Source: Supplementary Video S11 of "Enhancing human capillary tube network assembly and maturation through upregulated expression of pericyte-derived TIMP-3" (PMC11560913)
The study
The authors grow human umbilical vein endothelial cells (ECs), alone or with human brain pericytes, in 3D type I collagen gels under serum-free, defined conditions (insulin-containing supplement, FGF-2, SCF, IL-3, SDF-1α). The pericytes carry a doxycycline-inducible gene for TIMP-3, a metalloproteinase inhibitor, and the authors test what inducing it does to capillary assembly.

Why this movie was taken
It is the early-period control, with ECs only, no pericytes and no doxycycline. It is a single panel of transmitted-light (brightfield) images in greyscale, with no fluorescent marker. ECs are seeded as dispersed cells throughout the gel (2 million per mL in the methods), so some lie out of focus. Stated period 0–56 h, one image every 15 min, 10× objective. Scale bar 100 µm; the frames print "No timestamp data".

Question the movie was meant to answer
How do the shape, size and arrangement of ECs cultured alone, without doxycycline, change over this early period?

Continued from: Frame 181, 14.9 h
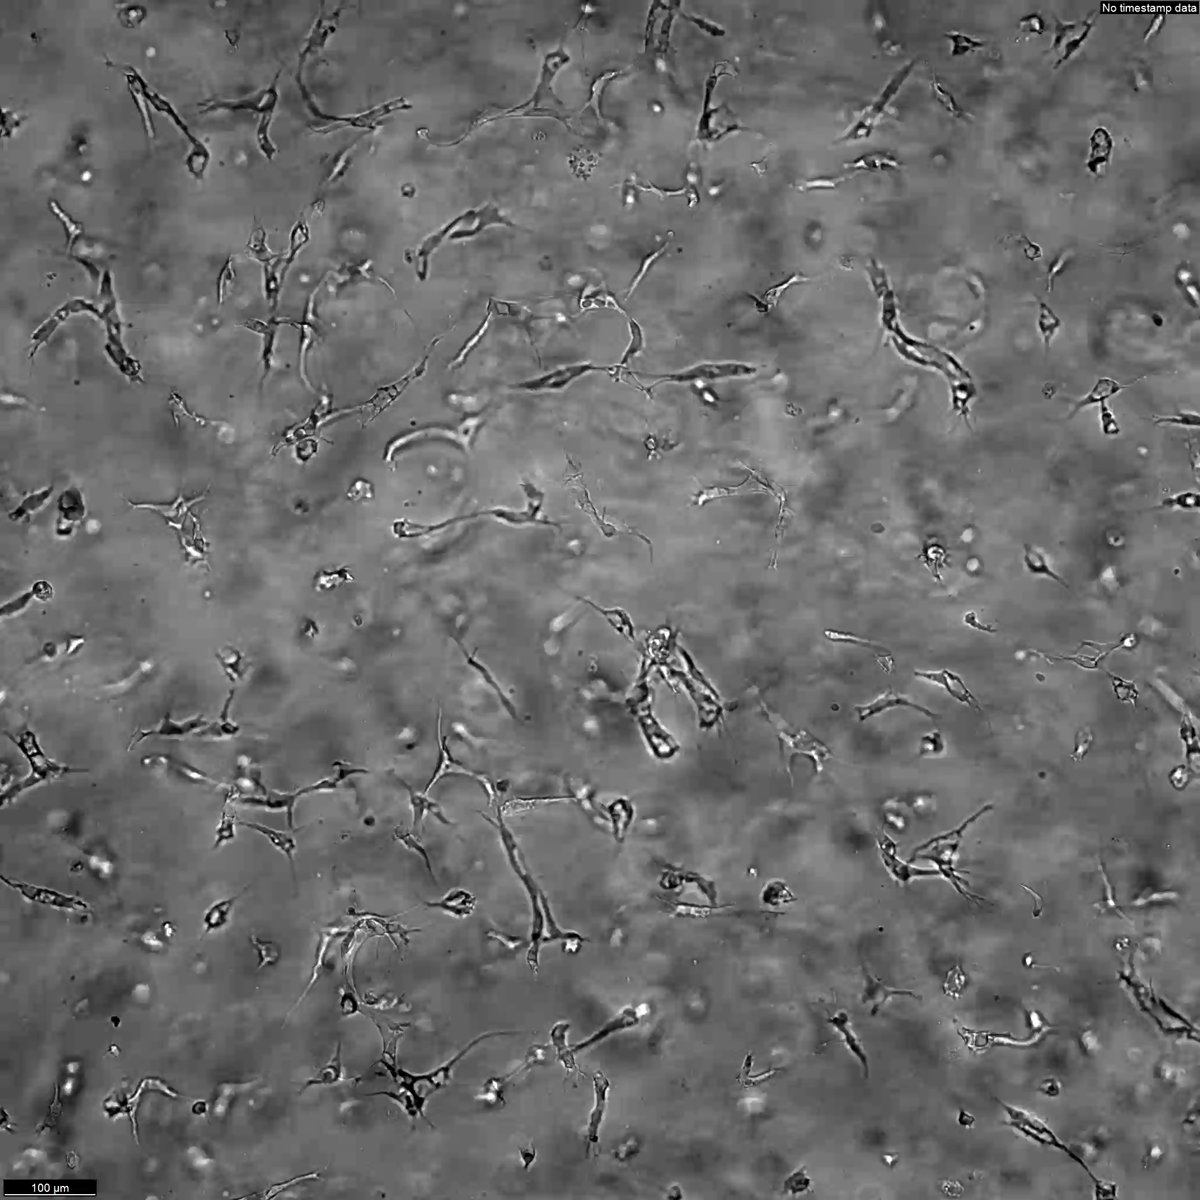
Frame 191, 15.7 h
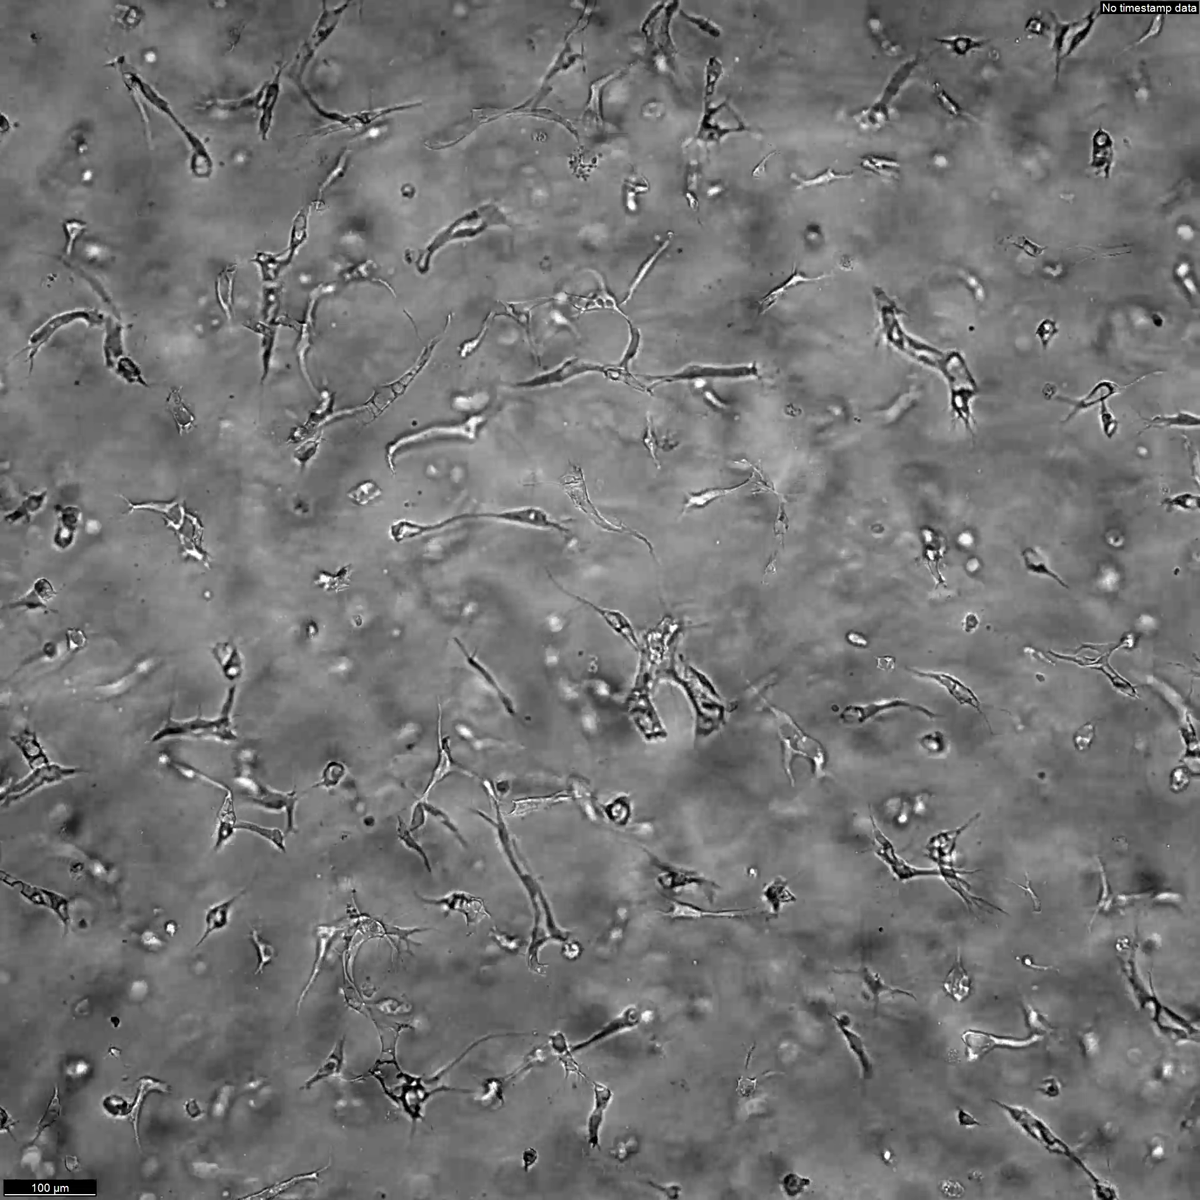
The endothelial cells keep trading contacts, with gains and losses nearly balanced, so the cords change shape more than they spread. Right of centre, a rod-like cell steadily shortens over about half an hour, leaving two compact bodies with no visible bridge. Near the top, a short bridged pair separates, and left of centre the end of a chain rounds up but keeps a thin tether. Such recoil probably reflects actomyosin tension exceeding weak adhesion. Near the right edge, by contrast, a compact cell elongates and appears to join its branched neighbour.

Contraction also consolidates established groups: the central cluster's arms become slightly shorter, and the upper end of the upper-right cord draws in. Above the centre, a lumpy cell smooths into a spindle nearly 200 µm long.

In the lower-right cluster, one body pulls back a long process and shows several clear compartments. These could be vacuoles, but folding of a contracting cell could look similar; no continuous lumen is evident.

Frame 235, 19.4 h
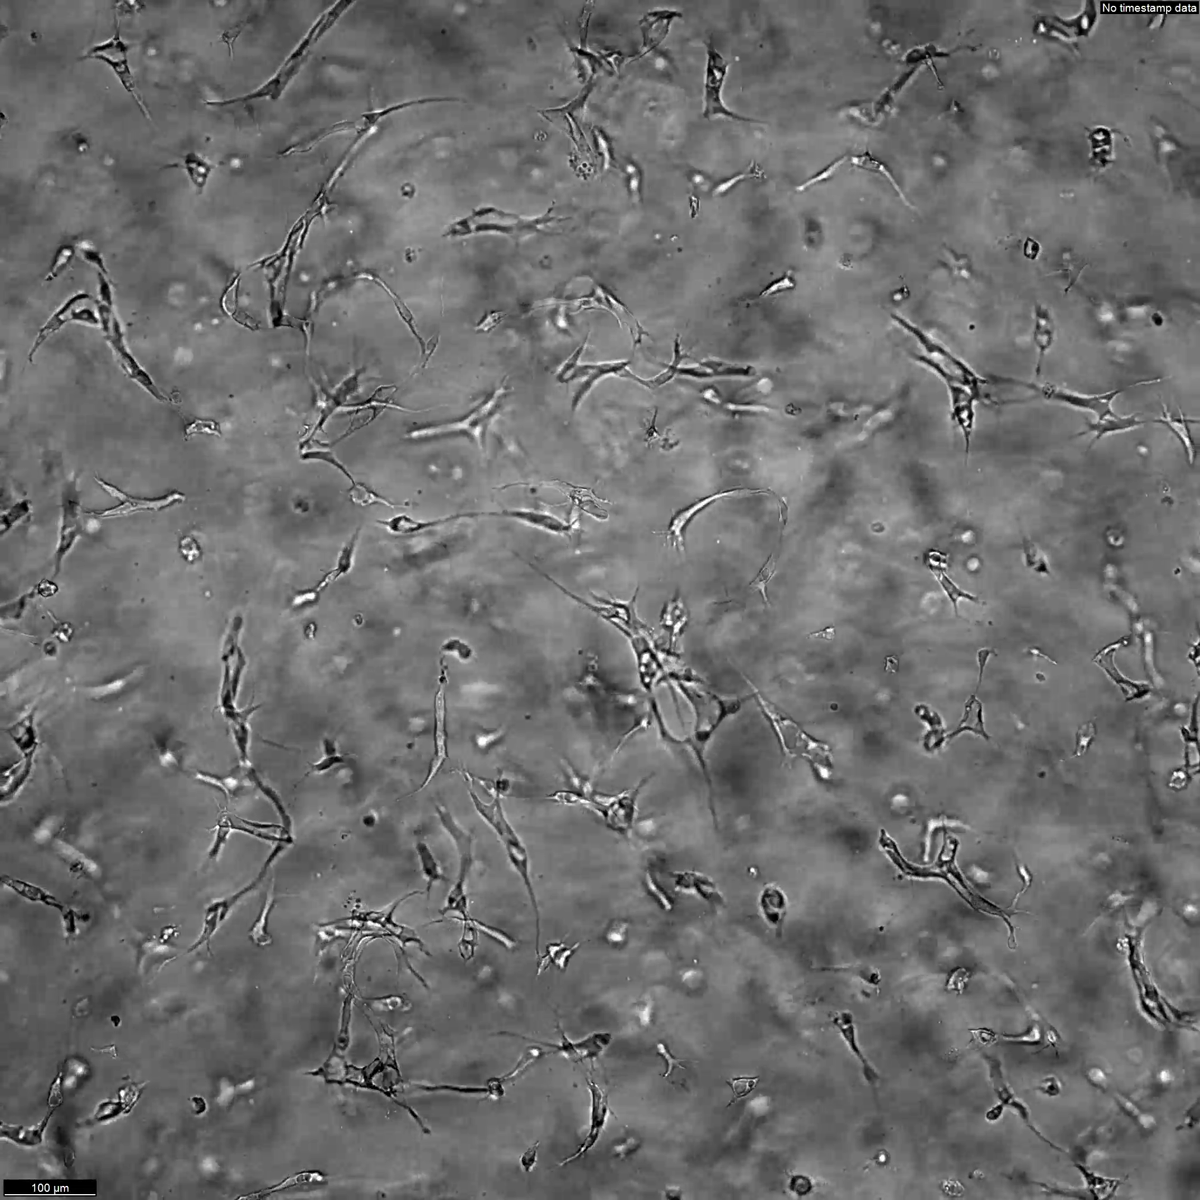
The endothelial cells now favour longer, multicellular cords, and the central cluster has closed into a ring. Its two arms converge on a clear gap, meet by about 18.8 h, then send a process roughly 85–90 µm long into the collagen. The enclosed oval, roughly 40 by 70 µm, could become a lumen, but it arose from cells wrapping a pre-existing gap rather than visible vacuole fusion. It may still hold collagen, and a fine line crosses it.

Elsewhere, the upper-right cord appears to join its branched right-hand neighbour by about 18–19 h, and left of centre a spindle lengthens and links cells into a cord over 300 µm long. The dark bottom cluster withdraws its broken upper strand by about 16.2 h, but a second, lower process, which had reached a nearby cell by 15.7 h, tightens into a taut link. The cluster thus rejoins the same chain through a different cell rather than repairing the lost contact. MT1-MMP-cleared paths and stronger junctions probably favour these gains.

Losses continue: right of centre, a spindle shortens into a compact body, and the three-way branch above the centre thins and loosens. The lower-right cluster smooths into a Y-shaped cord, making contractile folds likelier than stable vacuoles there.

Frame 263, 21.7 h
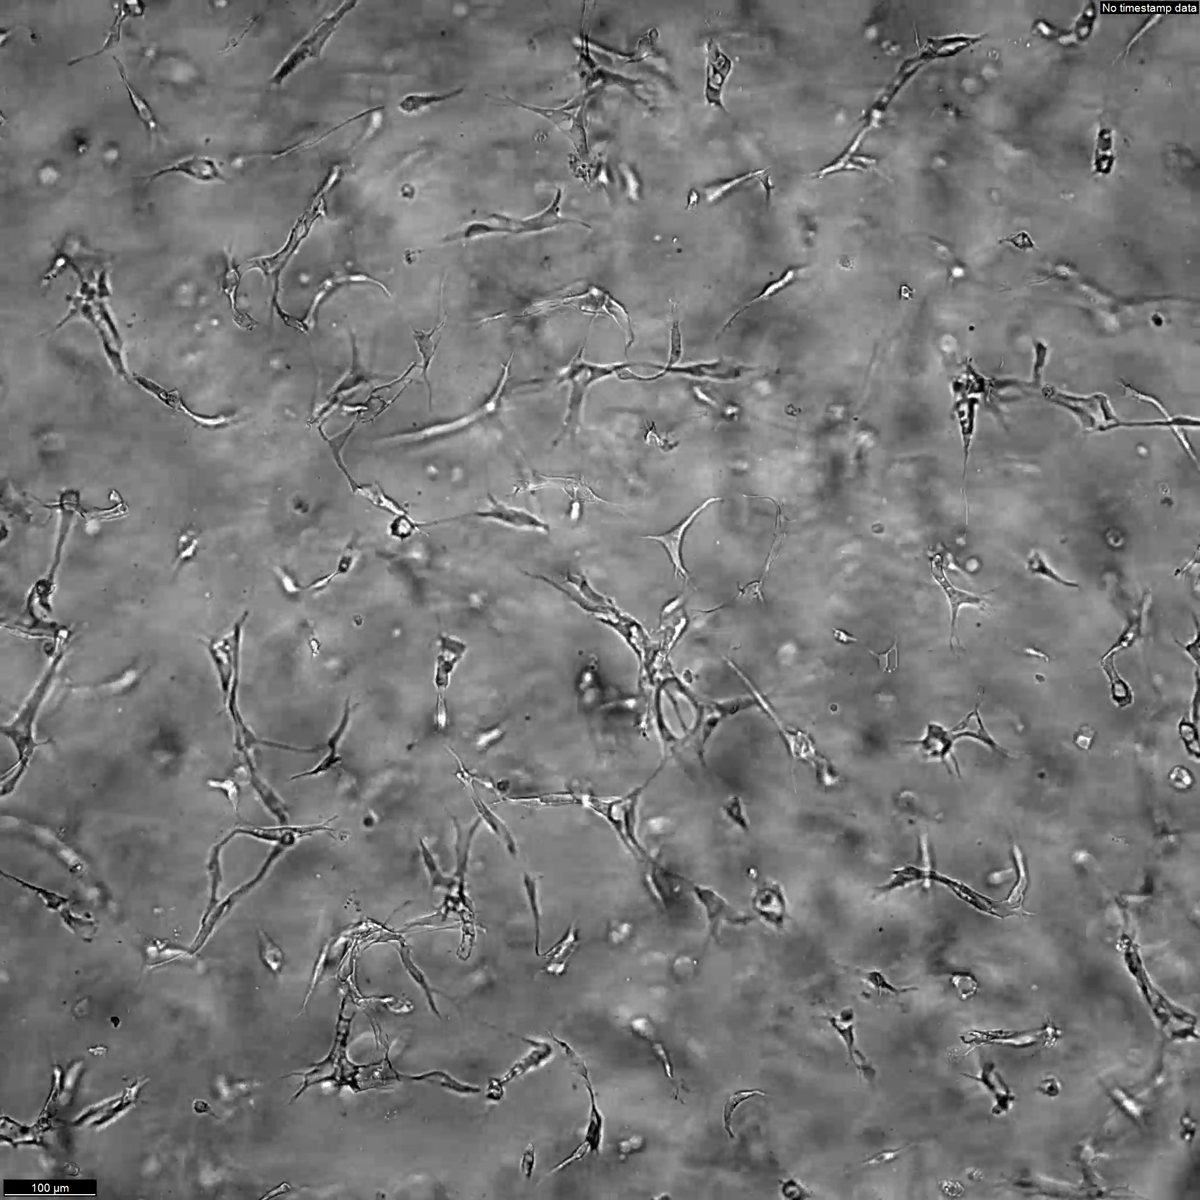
The endothelial cells are linking separate groups into longer chains, while the central ring keeps its opening but sheds a cell. The ring's long process withdraws early; a spindle then leaves its lower margin, separates by about 21.3 h and becomes compact. A thin bridge now reaches the cluster below, which also connects leftward to a spindle by about 21 h. The enclosed oval stays near 40 by 70 µm and is still crossed lengthwise, perhaps by a cell process or trapped collagen, so a pressurised, expanding lumen is not supported.

At lower right, the Y-shaped cord straightens into an arc and appears to join a neighbouring spindle by 20.5–21 h; cells near the left edge form another long cord. Conversely, the upper-right cord's paired-edge arm retracts into a dark mass while its rightward link persists, weakening the earlier lumen reading there. At upper left, a long chain breaks. Actomyosin pull is probably still removing weak contacts while junctions preserve others.

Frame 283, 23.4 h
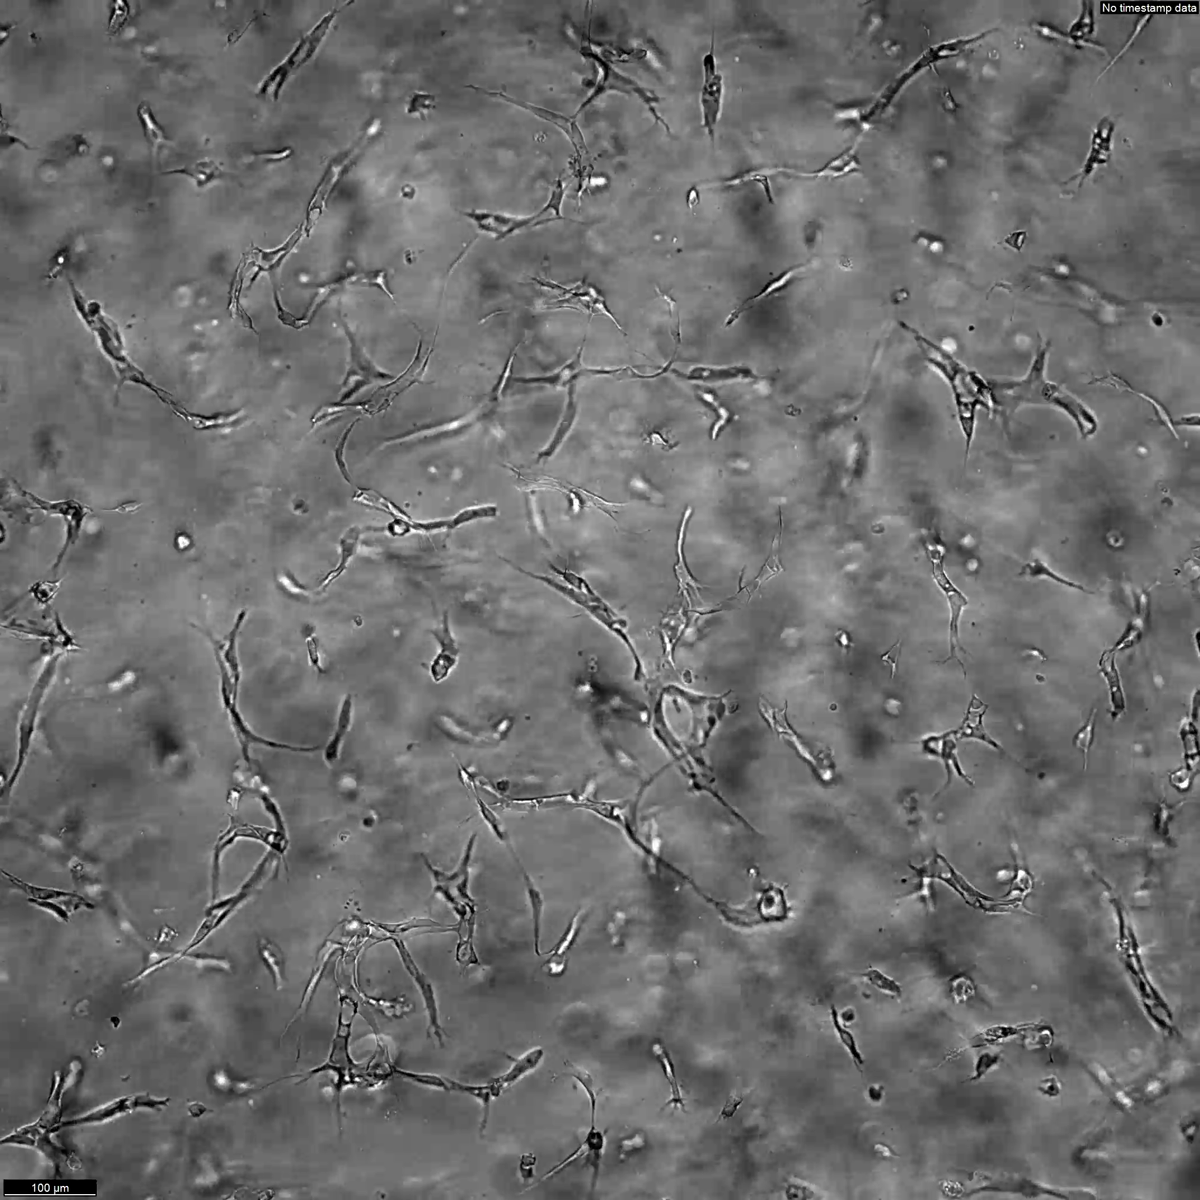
An endothelial cell now appears to divide while its neighbours assemble cords. Toward the lower right, a small spindle rounds up by about 22.7 h to a body about 21 µm across, becomes two touching bodies about 13–15 µm across by 23.2 h, then re-flattens. That timing and the near-equal halves fit mitosis, though DNA is unlabelled. One event does not show that the population is growing, and in related defined cultures endothelial tube formation is accompanied by an end to proliferation (PMC9441561). Rounding alone is not division: near the top left, a cell freed from the broken chain also rounds up but has not split by 23.4 h.

Partner exchange continues. The compact cell shed from the central ring stretches back and rejoins its lower margin by about 22.5 h, so its departure was temporary. The cluster below links through a drawn-out cell to a clear-centred round cell, and left of centre a thin tether becomes a thicker cord. At upper right, the dark mass keeps its branched right-hand neighbour and re-extends processes, arguing against degeneration, but that neighbour's outer thread to a cell at the right edge snaps by about 23.0 h and recoils.

The ring's opening does not clearly enlarge. In the bottom cluster, a smooth, clear, rounded space about 40 µm wide has appeared beside a compartmented stalk, possibly a vacuole or early lumen, but its persistence is untested.

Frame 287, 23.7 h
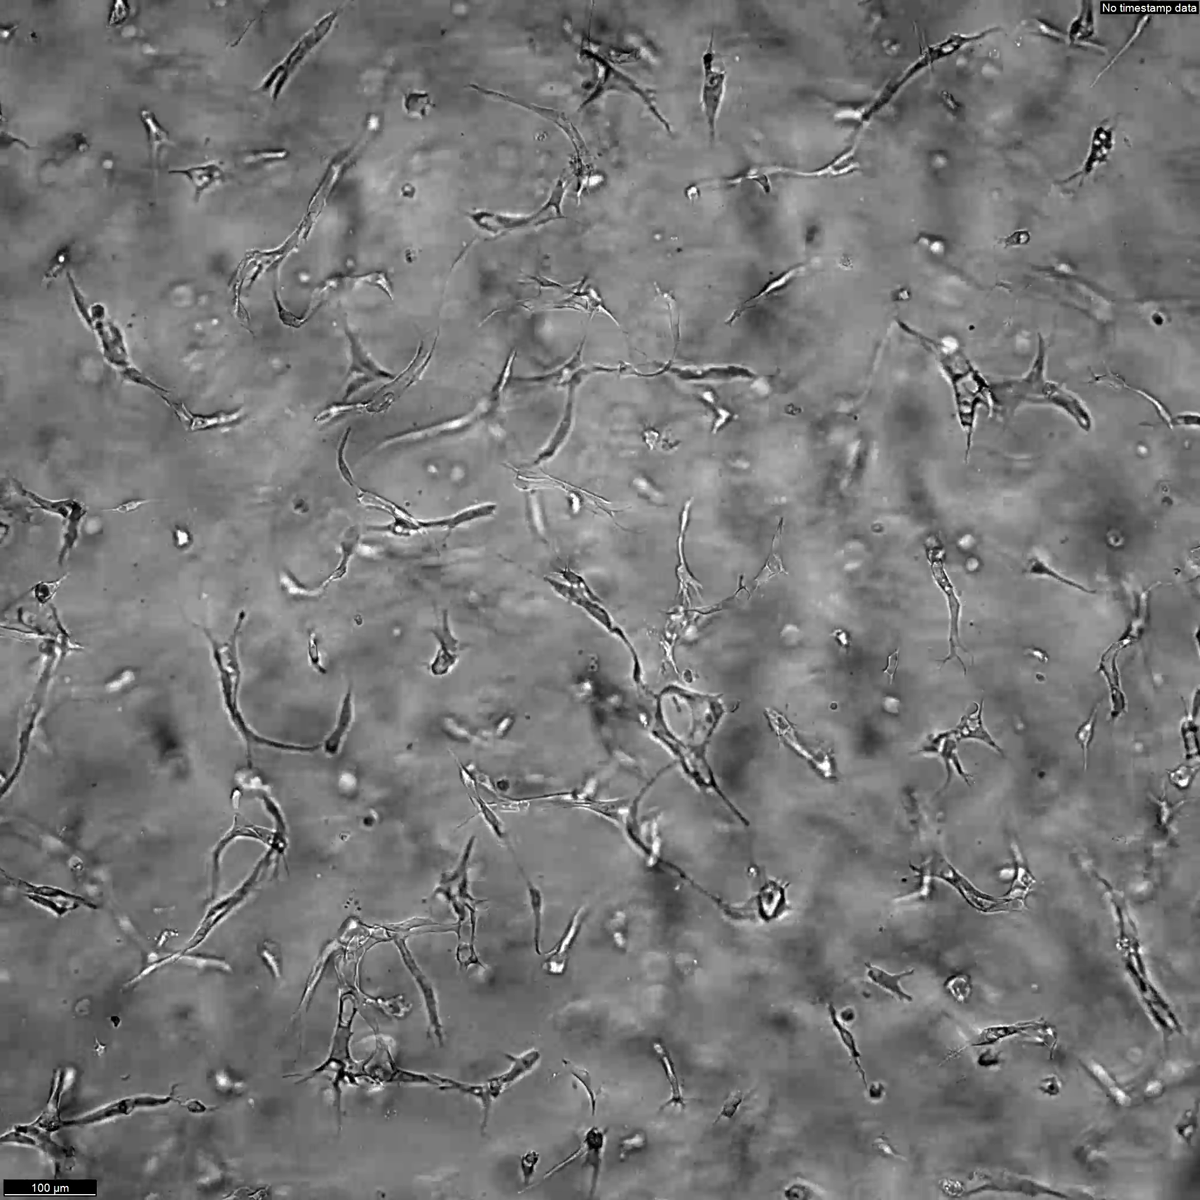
The endothelial cells make only small adjustments over this short interval, and neither candidate lumen gains support. The clear space in the bottom cluster has become smaller and less distinct, while its compartmented stalk looks broader and clearer. The clear-centred round cell joined to the chain below the ring has narrowed its interior to a wedge. Vacuole fusion should enlarge and stabilise such spaces, so transient vacuoles, folding or simple cell reshaping now seem likelier. The ring keeps its crossed opening while its tail shortens slightly.

Contacts still turn over. Near the top, the curved cell appears to lose its link to the dark branched group above, probably by retraction, though a thin bridge could have left focus. At bottom left, a branched cell's arm now appears to reach a compact neighbour. Toward the lower right, the re-flattened product of the apparent division sends out short processes, so it is probably gripping the collagen again within about half an hour of splitting; two separate daughters cannot yet be told apart.

